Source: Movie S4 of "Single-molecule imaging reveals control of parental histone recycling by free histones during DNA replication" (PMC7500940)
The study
The authors put nucleosomes with fluorescently labelled recombinant Xenopus histones on phage λ DNA, tether the DNA stretched in a microfluidic flow cell, add Xenopus laevis egg extracts, and use TIRF microscopy to follow what happens to the histones before and during replication. No cells are present.

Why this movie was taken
It belongs to a set comparing differently labelled histones during the licensing step, before replication starts. Here histone H2B carries Alexa Fluor 647 (H2B-T112C-A647, shown in yellow); the DNA itself is not shown. The DNA, tethered at both ends to about 70% of its full length, sits in high-speed supernatant (HSS) of eggs, which also contains unlabelled native histones. Single panel. It covers 3-14 min of incubation; 1 s of movie is 2.8 min. The Methods give 11 s between images, but this file's frame count suggests about 15 s, so the interval is unsure. Scale bar (white) 2 µm.

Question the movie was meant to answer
How do the position and brightness of labelled H2B on the DNA behave over time in this extract?

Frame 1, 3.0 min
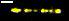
Each bright patch is a stretch of λ DNA carrying nucleosomes, in which DNA wraps around an (H3-H4)2 tetramer flanked by two H2A-H2B dimers. The label sits on H2B, so it follows the dimers and not the tetramer core or the DNA. In other work, dimers exchange more readily than H3-H4, since they sit at the outer part of the wrap.

The surrounding egg cytosol loads MCM2-7 helicases through ORC, Cdc6 and Cdt1, but HSS alone does not fire origins, so no fork should be displacing histones. It does hold chaperones, remodellers and a large pool of unlabelled histones. These could slide nucleosomes, evict dimers or swap labelled H2B for native H2B, which would dim a site without necessarily removing its nucleosome. Photobleaching would also dim it, so brightness alone cannot separate these.

At 3 min, the DNA still holds much labelled H2B, in about six or seven partly merged foci along roughly 8 µm. The large foci at both ends of the row are probably several nucleosomes closer together than the optics can resolve, while the faint focus near the middle carries fewer labelled dimers. Dark gaps lack detectable labelled H2B, but could hold native nucleosomes. Some label may already have been lost before this first frame.

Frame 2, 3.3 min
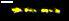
The labelled H2B stays on the DNA over these roughly 15 s: every main cluster from 3.0 min is still present, in the same order and with the same wide gaps. Whatever removes or exchanges dimers in this extract has not emptied a whole site in this interval.

The foci shift by only about 0.1-0.2 µm and change outline, with the two neighbours right of the widest gap now blending into one patch. This is probably the DNA itself moving. At about 70% extension it has slack between its tethers, so thermal motion can carry nucleosomes back and forth, partly across the line of the DNA, without their sliding along the sequence. Sliding would need a displacement that persists relative to neighbouring foci.

The rightmost cluster looks somewhat smaller, which could mean that a few labelled dimers left or bleached. Movement within the evanescent field or noise could do the same, so one frame does not establish loss.

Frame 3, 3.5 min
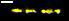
The labelled H2B still occupies the same four groups along the DNA, so about 30 s into the movie the extract has not cleared any site.

The clearest change is in the group beyond the widest gap. Its paired foci are pinched apart again, while the dim gap to their small neighbour has filled in, although the group's outer limits have barely moved. Slack DNA bringing neighbouring nucleosomes closer and farther apart within the optical blur explains this best. A nucleosome sliding into the gap is possible, but the new arrangement would have to persist.

The large cluster at the far end keeps its length but is narrower across the DNA and looks weaker. Some labelled dimers may have been evicted, exchanged for native H2B or bleached, though smaller sideways DNA motion would also narrow it. The opposite end cluster is no smaller than at 3.3 min, which weakens the earlier hint of loss there.

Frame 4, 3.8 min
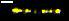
Labelled H2B has become sparser or less visible at interior sites, while both end clusters keep a strong signal. The small focus at the edge of the widest gap has faded to a faint remnant at nearly the same position, so its label dimmed in place rather than sliding into a neighbour. Across the gap, the paired foci have thinned into smaller, separate spots, mainly because the middle of that group dimmed.

Chaperone-assisted dimer eviction or exchange for native H2B could do this without removing the H3-H4 core. Bleaching could also dim sites unevenly where only a few fluorophores remain. A third possibility is that the DNA, freer to move farther from its tethers, briefly carried these nucleosomes deeper into the evanescent field, so the losses must persist to count.

The large end cluster that looked narrower at 3.5 min is broad and bright again, so that change was probably DNA motion, not H2B loss.

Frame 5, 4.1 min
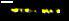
The labelled H2B that seemed to be thinning beyond the widest gap is visible again: the paired foci and the dim stretch between them have brightened and partly merged. Bleached dye would not recover like this, and unlabelled native H2B could not restore the signal. DNA motion in and out of the evanescent field therefore best explains the 3.8 min dimming there, and my suggestion of loss in that group now looks wrong. The small focus on the near side of the gap remains faint but present, so some of its dimers may really be gone.

The long end cluster has separated into a main body and a weak focus on its inner side, showing that it holds at least two nucleosome groups. The main body extends about 0.2 µm outward while the weak focus stays near its earlier place, probably because slack DNA is redistributing, though label lost between them would also open this gap. The neighbouring focus has lost most of its inner tail, and the opposite end cluster is smaller. Either could be dimer loss, but both need to persist.

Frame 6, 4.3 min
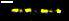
The small focus beside the widest gap has now dimmed almost to background, while its neighbours stay bright. It has weakened over three frames at nearly the same position, so this is the best candidate so far for real loss of labelled H2B. With only a few fluorophores there, dimer eviction, exchange for native H2B and bleaching all remain possible. The H3-H4 core may still be in place.

Two losses suspected at 4.1 min now look wrong: the focus next to the long end cluster has regained its inner breadth, and the opposite end cluster is larger again. DNA motion probably explains both.

Beyond the gap, the main group and its small partner have moved together about 0.1-0.2 µm toward the gap, while the end cluster has not followed. A shared shift suggests a slack DNA segment moving rather than individual nucleosomes sliding. The partner is also dimmer, but this group has recovered from dimming before, so that loss is unproven.

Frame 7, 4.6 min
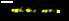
The labelled H2B beside the widest gap was not lost: that small focus is clearly visible again, within about 0.1 µm of its old position, so my best candidate for dimer loss at 4.3 min now looks wrong. Native H2B carries no dye and bleaching is permanent, so the dimers there probably stayed bound while slack DNA moved in the evanescent field. Blinking of a few Alexa 647 dyes could also explain it.

The small partner beyond the gap has brightened too, while the paired foci beside it have become thinner and dimmer, with two separate peaks. Their near edge has drawn back from the gap, so the shared shift at 4.3 min did not persist, which argues against sliding.

The long end cluster now resolves into about three nucleosome groups as its weak inner focus rejoins the main body. The focus next to it and the opposite end cluster are smaller. Dimer eviction, exchange or bleaching may contribute, but similar dimming has reversed before.

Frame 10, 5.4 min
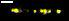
The focus next to the long end cluster has lost nearly all its visible labelled H2B, the largest change at one site so far. It did not fade steadily: the label first spread toward the widest gap as two joined peaks, probably as slack DNA separated nucleosome groups within it, then fell to a faint spot within about 15 s. Independent bleaching or dimer-by-dimer exchange should usually remove many dyes more gradually, so this suggests many dimers leaving together, perhaps with whole nucleosomes, or that DNA segment swinging out of the evanescent field. Its neighbours remain visible, so any such excursion was local. Earlier dimming reversed, so this loss must persist.

The small focus beside the gap is brighter at the same position. It may have gained some neighbouring label, but the increase looks too small to account for the loss.

Across the gap, the paired foci have brightened and moved about 0.3 µm inward over several frames, while their small partner moved less. Uneven DNA slack could explain this; sliding is possible. The opposite end cluster stays put.

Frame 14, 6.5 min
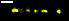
The small partner beside the paired foci across the gap has lost its visible labelled H2B, leaving about 1.5 µm without detectable label before the end cluster. The partner was bright at 5.7 min, dimmer but distinct through 6.2 min, then gone about 15 s later. The paired foci kept their positions and became thinner rather than brighter, which argues against the partner's nucleosomes having slid or been drawn into them. Removal of its remaining dimers, alone or with whole nucleosomes, could explain this, as could bleaching of a few last dyes or another DNA excursion, so the loss must persist.

The sudden loss I proposed at 5.4 min was not complete: the site next to the long end cluster shows labelled H2B again, though more weakly than before its collapse. DNA motion probably hid part of it, while some dimers may really be gone. The end cluster's weak inner focus has nearly faded out, but both end clusters and the small focus beside the gap still hold label.

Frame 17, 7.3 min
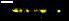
The labelled H2B has not returned to the small partner's site, which has stayed dark since 6.5 min, about 45 s. This is the longest complete absence of label here so far, so real dimer loss or bleaching of the last dyes is now more likely than a brief DNA excursion, though not proven.

The end cluster's weak inner focus, which had nearly faded out at 6.5 min, is clear again at the same place, so its dimers were probably hidden by DNA motion or dye blinking rather than lost. The neighbouring site is brighter too.

The small focus and the paired foci moved about 0.2 µm together toward the long end cluster at 6.8 min, then largely returned, as expected of a shared DNA segment and not of sliding nucleosomes. The paired foci also dimmed and recovered, while the small focus has weakened over two frames to a faint smear. The opposite end cluster kept its size through 7.0 min, then shrank to one compact spot; some dimers may have left, but both dimmings must persist.

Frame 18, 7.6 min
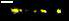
The site next to the long end cluster has again lost nearly all its visible labelled H2B, falling within about 15 s from a compact bright focus to a trace barely above background. The cluster's inner focus has kept its place and become more compact, so the missing nucleosomes have probably not slid into it. Dimers leaving together, perhaps with whole nucleosomes, could explain a drop this abrupt, as could bleaching or blinking if only a few dyes remained. This same site recovered after its 5.4 min collapse, though, so a local DNA excursion out of the evanescent field remains plausible until the darkness persists.

Both dimmings suspected at 7.3 min have reversed: the small focus is brighter and compact again, and the opposite end cluster has regained its breadth, so neither was H2B loss. The paired foci show two peaks again, as they have before. The small partner's site has now stayed dark for over a minute, which strengthens the case for permanent loss of label there, by removal or bleaching.

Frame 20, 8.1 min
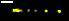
The paired foci across the gap have lost the visible labelled H2B of their near member, abruptly: two bright peaks were still resolved at 7.8 min, and about 15 s later only one compact focus remains. That focus sits where the far member was and is no brighter, so the near nucleosomes probably did not slide into it. Dimers may have left together, perhaps with whole nucleosomes, but this group has dimmed and recovered before, so the loss must persist.

The 7.6 min collapse next to the long end cluster was not a complete loss, because a weak focus has reappeared there. It lies about 0.2 µm closer to the gap than it did at 7.3 and 7.8 min. The long end cluster's outer edge has drawn inward by a similar amount since 7.6 min, within its usual fluctuation. The opposite end cluster has also crept about 0.2 µm in this direction since the start, which for that cluster is outward. Sample drift together with DNA motion explains this better than nucleosomes sliding along the DNA.

The small focus brightened, then dimmed, and the opposite end cluster shrank; both have reversed before. The small partner's site remains dark, now for about 1.6 min, further favouring lasting loss of its label.

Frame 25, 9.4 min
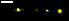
The long end cluster has abruptly lost most of its visible labelled H2B. It stayed about 1.6 µm long, with its outer focus only flickering, until 9.2 min; about 15 s later one compact focus remains where the main body was, with a trace of the inner focus. The neighbouring site went dark in the same step and the small focus beside the gap nearly did, while the foci across the gap held or brightened. Independent dimer eviction or bleaching should not strike several sites at once, so a shared cause is likelier: this half of the DNA moving out of the evanescent field, or a local loss of focus. Concerted removal of dimers or whole nucleosomes remains possible if the darkness persists. The DNA probably did not break, because the remaining foci kept their places.

The near member of the paired foci has stayed dark for about 1.3 min, and the small partner's site for about 3 min. Both now favour lasting label loss, though exchange for native H2B, eviction and bleaching cannot be separated.

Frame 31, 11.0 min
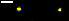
The DNA between the two end clusters has now lost all its visible labelled H2B, site by site. The small focus beside the gap was gone by 9.7 min and stays dark, as does the site next to the long end cluster, which vanished at 9.4 min. The last of the paired foci held its place as a compact spot until 10.5 min, then disappeared within about 15 s without drifting. Such in-place, abrupt loss argues against sliding and fits removal or bleaching of a few remaining labelled dimers; eviction, exchange for native H2B and loss of whole nucleosomes still look alike. This last site has been dark for only two frames.

The long end cluster recovered only partly from its 9.4 min collapse. Its inner side brightened again and it spanned about 1.3 µm at 10.0 min, so DNA motion or blinking probably hid that label. Its outer 0.4-0.5 µm never returned, and its main body keeps about half its 9.2 min signal, which favours lasting label loss on that stretch. The inner focus persisted through 10.8 min and is missing only now, so that loss is unproven. The opposite end cluster dimmed from 10.2 min and has partly recovered. It now lies about 0.3 µm farther out than at 3.0 min, and both end clusters have just moved sideways together by about 0.2 µm, probably sample drift rather than sliding.

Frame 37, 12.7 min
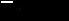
Both end clusters of labelled H2B have dropped below detection, one after the other, but the second has been dark for only this frame. The opposite end cluster held until 11.6 min, weakened at 11.9 min and was gone by 12.1 min, and it has stayed dark since. The long end cluster changed shape without lasting loss through 12.1 min, then shrank to a small spot and fell to a trace within about 30 s. Many sites here have dimmed and recovered, so this last darkness may be blinking of a few dyes or a DNA excursion rather than loss. The cluster's inner focus never returned after 10.8 min, which now favours real loss there.

The opposite end cluster crept outward by about 0.3 µm before it vanished, and the long cluster's remnant stayed within about 0.2 µm of where it has been since 9.4 min, so neither shows sliding toward a neighbour. Because the ends darkened separately, one loss of focus cannot explain both. The abrupt endings probably reflect few remaining dyes.

So far the H2B sites have mostly kept their places while their label disappeared unevenly. Dimer eviction, exchange for native H2B, whole-nucleosome loss and bleaching look alike on this one DNA, and H3-H4 cores may still be bound.

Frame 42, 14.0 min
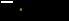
The long end cluster has kept some labelled H2B, so its darkness at 12.7 min was a brief dropout and not loss. Within about 15 s a compact focus returned near its old place, was brightest at 13.2 min, then fluctuated at a lower level. Bleached dyes cannot recover, and native H2B is dark, so blinking of a few Alexa 647 dyes or movement of the DNA in the evanescent field probably hid the signal. Rebinding of released labelled H2B at the same spot is possible but less likely. The final inward shift of roughly 0.3 µm is a single step, within what slack DNA could produce.

No other site recovered: the opposite end cluster has been dark for nearly 2 min and the interior sites for 3 min or more, favouring lasting label loss. Over the movie, H2B label largely disappeared with little evidence of sliding; one small remnant persisted. In companion movies from the same set, H3 and H4 carrying the same dye keep about three quarters of their displayed signal after as many images, so bleaching or loss of whole nucleosomes alone is unlikely to explain this. Departure of H2A-H2B dimers, by eviction or by exchange for native H2B, fits best, though laser exposure could differ between movies.

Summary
Nucleosomes on λ DNA carry labelled H2B in dimers that flank the (H3-H4)2 core. The extract can license this DNA but does not fire origins, so no fork should be displacing histones. Its chaperones, remodellers and native histone pool could still evict or exchange dimers; in cells too, H2A-H2B exchanges far more than H3-H4 outside replication (PMC9994263).

At 3.0 min, labelled H2B formed six or seven partly merged foci over about 8 µm. Early dimmings mostly reversed, probably because slack DNA moved in the evanescent field or dyes blinked. Lasting losses then accumulated site by site: the small partner across the gap by 6.5 min, the near paired member by 8.1, the outer part of the long end cluster and the site next to that cluster by 9.4, the small focus by 9.7, the last paired focus by about 10.8 and the opposite end cluster by 12.1. The displayed signal was about half its starting value at 6.5 min, a quarter at 9.4 min and 1-2% at the end. The brightest foci are saturated, so true early loss may be larger. Only one weak spot, within the long end cluster's original span, remained at 14.0 min.

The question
The movie answers the position and brightness question clearly, and the cause only with help from its companions. Labelled H2B stayed within about 0.5 µm of its starting sites, part of that probably sample drift, while its signal fluctuated and then largely disappeared. The frames at 3.0, 6.5, 8.1, 9.4 and 14.0 min show this: about seven foci dwindle to one. Sites usually darkened without a neighbour gaining matching signal, so long-range sliding is not supported, although sliding shorter than the optical blur would be missed.

On its own, this movie cannot separate dimer eviction, exchange for native H2B, whole-nucleosome loss and bleaching. The companion movies narrow this. H3-T80C and H4-E63C with the same Alexa 647 dye keep about three quarters of their displayed signal after the same number of images, and nearly 60% by the end of their 60. H2A-K119C with Cy5 falls to about 3%, while H3-K36C with Cy5 keeps about 73% over 31 images. Label on the dimers is lost while label on the tetramer mostly stays, so dimer eviction or exchange is the likeliest main cause, with some bleaching. This is one DNA per histone, laser exposure is not stated for each movie, and saturation hides some loss on the brighter H3 and H4 DNAs. If images were 11 s apart, this movie would span about 8 min rather than 11.

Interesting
1. The final H2B spot lies about 0.3 µm inward of the remnant that the long cluster had kept since 9.4 min. It may be that remnant displaced, or the inner focus reappearing: it matches where that focus sat early on, but the focus was last seen about 0.3-0.4 µm farther inward. Confidence is low; staining the DNA and adding a fixed sequence mark would test this.

2. By about 9 min, foci at both ends had moved the same way along the DNA, the long cluster and its neighbour inward and the opposite end cluster outward, by roughly 0.1-0.3 µm. At about 11 min both end clusters also moved sideways together by about 0.2 µm. Drift of the sample is the simplest reading; slack redistribution may add to it, and extract is known to take up slack on doubly tethered DNA as it assembles nucleosomes (PMC8056035). Confidence is moderate; immobile fiducial beads and two-colour tracking of H2B and a DNA mark would test it.

3. Interior sites emptied before the end clusters were fully lost, although the outer part of the long cluster went at 9.4 min together with its neighbour. More starting dimers probably explain the longer survival, but neighbouring nucleosomes or reduced motion near tethers might protect dimers. Confidence is low; dye counting across many DNAs, buffer-only controls and varied laser exposure would separate these.

